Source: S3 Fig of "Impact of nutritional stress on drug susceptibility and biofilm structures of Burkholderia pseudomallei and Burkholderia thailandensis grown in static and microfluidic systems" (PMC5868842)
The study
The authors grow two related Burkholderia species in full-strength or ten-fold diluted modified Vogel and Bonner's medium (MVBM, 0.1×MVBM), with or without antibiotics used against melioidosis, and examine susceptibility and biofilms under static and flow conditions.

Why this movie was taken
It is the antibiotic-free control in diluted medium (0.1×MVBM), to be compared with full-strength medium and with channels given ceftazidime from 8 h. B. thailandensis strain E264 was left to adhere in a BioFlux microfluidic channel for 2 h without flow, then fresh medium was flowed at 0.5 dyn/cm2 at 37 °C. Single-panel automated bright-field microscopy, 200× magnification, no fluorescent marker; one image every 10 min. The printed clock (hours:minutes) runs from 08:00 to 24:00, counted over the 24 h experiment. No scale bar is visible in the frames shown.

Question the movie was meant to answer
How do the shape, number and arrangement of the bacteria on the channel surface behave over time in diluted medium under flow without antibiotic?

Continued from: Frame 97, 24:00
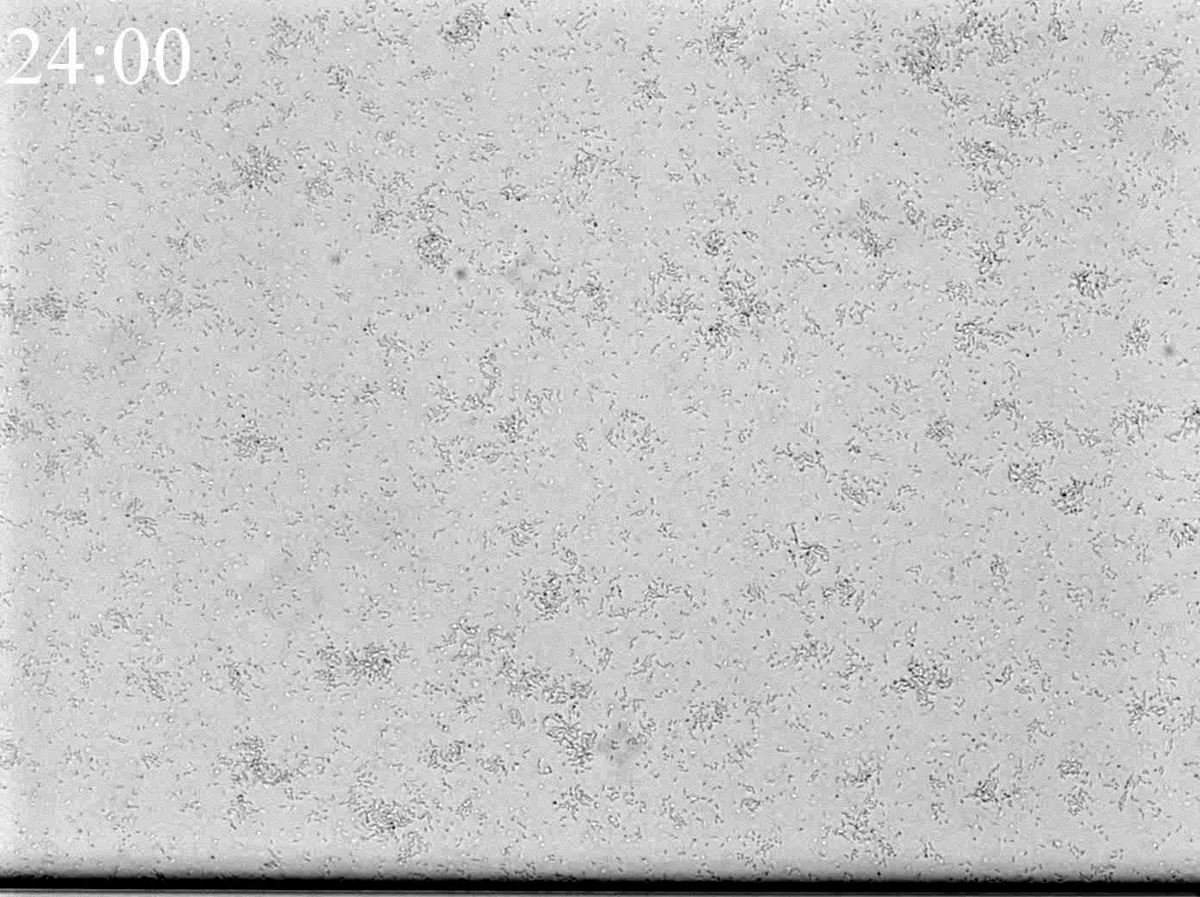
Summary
*B. thailandensis* colonises the channel wall through attachment, division, release and recapture, while flow renews the lean medium and removes loose cells. At 08:00 the wall carries sparse rods, bent pairs and small flat clusters, whose anchored cells hold their places. Single cells begin to add to the wall within the first half hour, then roughly double every two hours to 13:30, often in trails on one side of clusters, while small founder groups also enlarge. Founder clusters loosen by 15:30, probably as sisters separate after division. By 17:30 the cells are more evenly spread, and scattered cells peak around 18:00 to 18:30. They then thin gradually until about 21:40, by nearly a third, while small groups grow and total cover hardly changes. Turnover quickens from 22:00, and at 22:50 small, dot-like cells rise by almost a third within ten minutes. They stay abundant to 24:00 but often change position, so they are probably loosely held or near the wall. The population ends as patchy, mostly flat microcolonies among changing single cells. Matrix, viability and signalling are invisible here.

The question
The movie answers this partly: clearly for the general pattern, less so for numbers and mechanism. Cells at 08:00 and 09:00 include many long rods in pairs and clusters. By 13:30 most are shorter, suggesting that division outpaces elongation; those left at 20:40 are slightly longer again. Scattered cells rise from about 200 at 08:00 to about 2,700 at 18:00, fall to roughly 1,800 by 21:40, and return to about 2,500 in the late influx. These counts are approximate, since touching cells merge and focus sharpens over time. Arrangement shifts from isolated clusters to a dispersed layer, then to persistent patches with mobile dots at 24:00. No general filamentation or thick biofilm appears. One straight structure of about five rod lengths comes apart at 20:40, as joined rods would. In the companion movies, full-strength medium without drug ends as a thick, dark layer, and ceftazidime in diluted medium ends as a mesh of long filaments, so thinness here goes with dilution and short rods with the absence of drug. Each condition is represented by one field.

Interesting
First, trails of short cells repeatedly extend from the same side of clusters (11:30 to 15:30), and one dark, probably upright cell twice loses half its darkness in a single step (13:20 and 16:20) while staying in place. Daughters may be shed and recaptured downstream, so colonies seed their neighbours. I am moderately confident; reversing the flow while tracking a few fluorescent founders would test it.

Second, between 19:20 and 21:40 scattered rods thin while small groups and microcolonies persist or grow. Neighbours or matrix may improve anchorage. I am fairly sure of the difference but not of its cause. Stepped shear, matrix staining and polysaccharide mutants could separate the explanations.

Third, small cells appear abruptly at 22:50, after forty minutes or more of faster turnover, and keep changing position through 24:00. They could be dispersed cells from elsewhere in the channel, perhaps motile, although altered flow or a small focus change could contribute. Confidence in the appearance is high, in dispersal low. Rapid imaging at several focal depths, flow records, upstream imaging and non-flagellated mutants would help.

